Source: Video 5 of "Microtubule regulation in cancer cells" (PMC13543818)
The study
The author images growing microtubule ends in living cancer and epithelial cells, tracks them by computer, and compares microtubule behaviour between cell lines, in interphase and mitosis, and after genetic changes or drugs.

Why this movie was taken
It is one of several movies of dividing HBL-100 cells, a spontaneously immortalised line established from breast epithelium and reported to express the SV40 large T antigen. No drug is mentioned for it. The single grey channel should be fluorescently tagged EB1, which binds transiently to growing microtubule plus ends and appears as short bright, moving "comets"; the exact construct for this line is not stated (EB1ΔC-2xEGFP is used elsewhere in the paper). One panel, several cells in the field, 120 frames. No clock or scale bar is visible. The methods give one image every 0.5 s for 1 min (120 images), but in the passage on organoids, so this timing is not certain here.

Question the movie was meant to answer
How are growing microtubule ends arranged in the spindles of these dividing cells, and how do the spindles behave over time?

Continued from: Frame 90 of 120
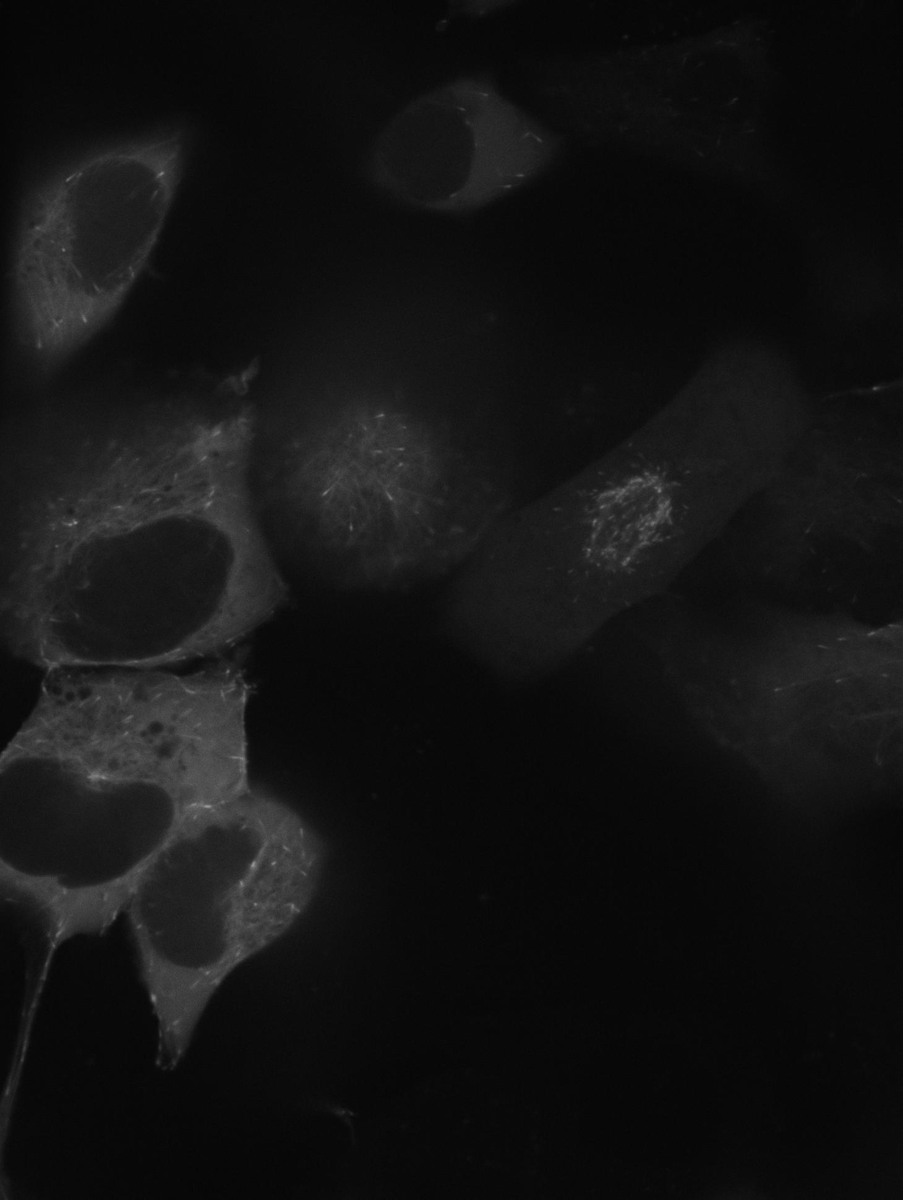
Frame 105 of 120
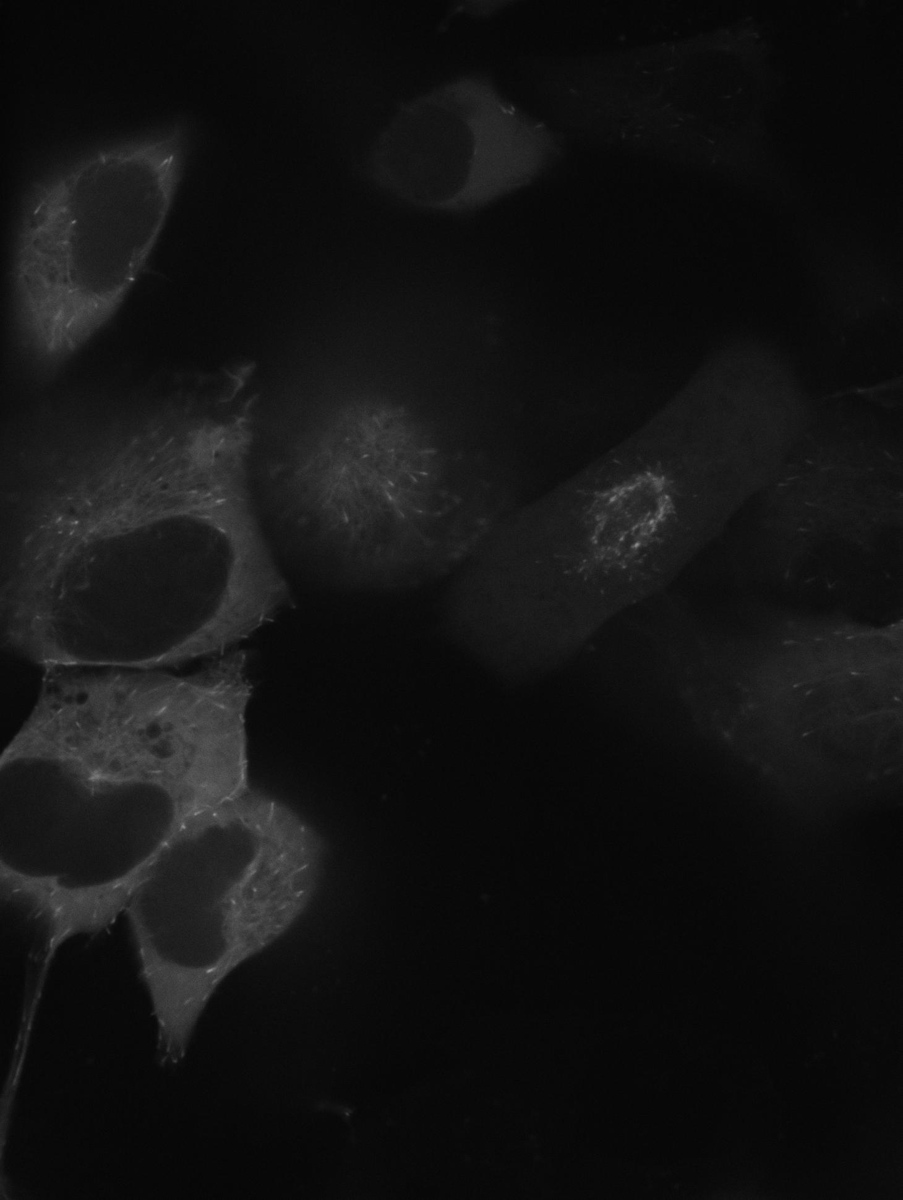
Growing ends keep turning over, and no cell visibly advances to the next stage of division. In the rounded neighbour, comets fan out again from the shared centre, now most clearly to the right and downward, and practically all of them move outward.

The mitotic spindle shows its two poles most clearly so far. At its lower left end short comets spread from one spot into a distinct astral fan, and a second, smaller fan leaves the opposite end. Its EB1 now lies more along the two sides, around a more open dark middle, as in a spindle whose sides bow around chromosomes, although a focus change could also open the gap. Its turn toward the cell's long axis has slowed. It is now nearly a fifth longer than at the start, which could reflect pole separation, or the lower left pole tilting into the focal plane, as its sharper fan suggests.

In the cell with the large oval nucleus, several ends reach the lower right margin, where comets now point at the cell edge. Ends also collect at the lowest cell's tapered tip. Its line of comets beside the nucleus brightened and then broke up, as expected if successive ends grow along one guided route.

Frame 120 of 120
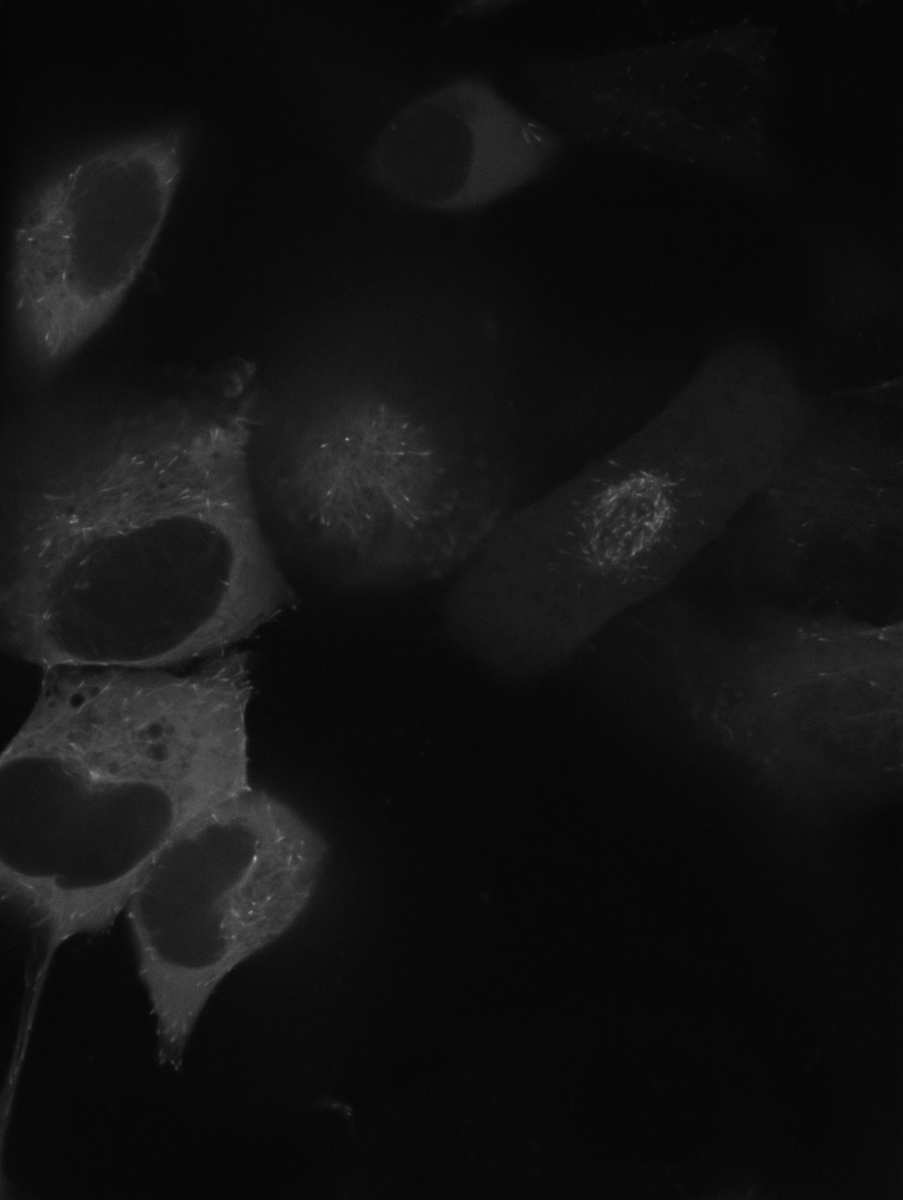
The mitotic spindle has stopped turning and lengthening, while the growing ends inside it reorganize: the open middle of frame 105 fills with short strands, and small comets now fringe its upper and left sides. Comets still fan outward from both poles. The two halves stay joined with no central gap, so no anaphase occurs, and the spindle ends as it began: bipolar, renewing its ends quickly, only somewhat longer and lying closer to the cell's long axis.

The rounded neighbour's comets still fan from one centre, without a second pole. In the cell with the large oval nucleus, comets gather at the lower right margin and then mostly disappear, as expected if ends stop growing or shrink at the cortex. Its upper corner changes from pointed strands to a rounded loop, probably membrane ruffling. The lowest cell's nuclear edge again lines up comets, and they still grow away from the tapered tip, supporting repeated growth along a guided route.

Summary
These cells keep their microtubule arrays in place while constantly replacing the ends that grow. EB1 marks only plus ends that are adding tubulin, so each comet lasts until its microtubule pauses, shrinks or leaves focus. If the 0.5 s interval applies, the 120 frames cover about one minute.

In the interphase cells, comets occupied new places by frame 15 while the arrays kept their layout. The focus in the nuclear indentation, probably a centrosome, stayed fixed, and about four in five comets in that cell moved away from it. The rounded neighbour kept a radial array around one centre throughout, with about 86% of comets moving outward.

The elongated cell holds a bipolar spindle. Short astral comets fanned outward from its two ends (clearest at frames 91 to 105), while most comets inside ran along the axis between them. Its strands and points are changing rows of these comets. From about frame 45 to 100 the spindle turned roughly 10° toward the cell's long axis, and by frames 91 to 105 it was nearly a fifth longer than at the start. It did not enter anaphase.

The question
The movie answers this for one spindle. Its growing ends point away from two poles outside the spindle (88% of 171 tracked comets) and lie mostly along the pole axis inside it (75% within 45°, against 50% by chance), where comets travel both ways. Astral ends grew faster than ends inside (1.6 against 1.3 pixels per frame), as reported for metaphase pig kidney cells (PMC13322201), although tilt and crowding could exaggerate the difference here. Over the movie the spindle turned and lengthened modestly while an interphase nucleus in the same field did not turn. Part of the lengthening may be a pole tilting into focus. Without a DNA marker, prometaphase and metaphase cannot be told apart.

The rounded neighbour is less certain. It shows one centre, no second pole, and growth as fast as in the interphase cells (1.8 pixels per frame). That leans toward an interphase aster over a nucleus, but a pole seen end-on is not excluded.

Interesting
1. The mitotic cell is elongated rather than round, and its astral comets stay short: 95% of tracked comets stayed within about 0.6 spindle lengths of the nearer pole. Some approach the nearby sides, but none was seen to reach the cell's ends. The spindle nevertheless turned toward the long axis. Cortical dynein pulling on astral microtubules turns spindles in other cells (PMC7521479), but here long asters may lie out of focus. Confidence in the turn is high, in the cause low. Z-stacks with a tubulin label, and LGN or dynein inhibition, would test it.

2. In the lowest cell, comets follow one another along the concave nuclear edge throughout, almost all growing away from the tapered tip. The nucleus may guide them, or a stable bundle of one polarity may serve as a track. The shared direction is fairly certain, the cause is not. A tubulin label and disruption of nuclear envelope linkers could separate these.

3. At the free edge of the cell with the indented nucleus, some comets arrive head-on and others travel along the edge in both directions, so the cortex probably deflects ends as well as stopping them. Confidence is fairly high for movement along the edge and low for the molecules. TIRF imaging with a membrane marker, and depletion of CLASP or ACF7, would test it.

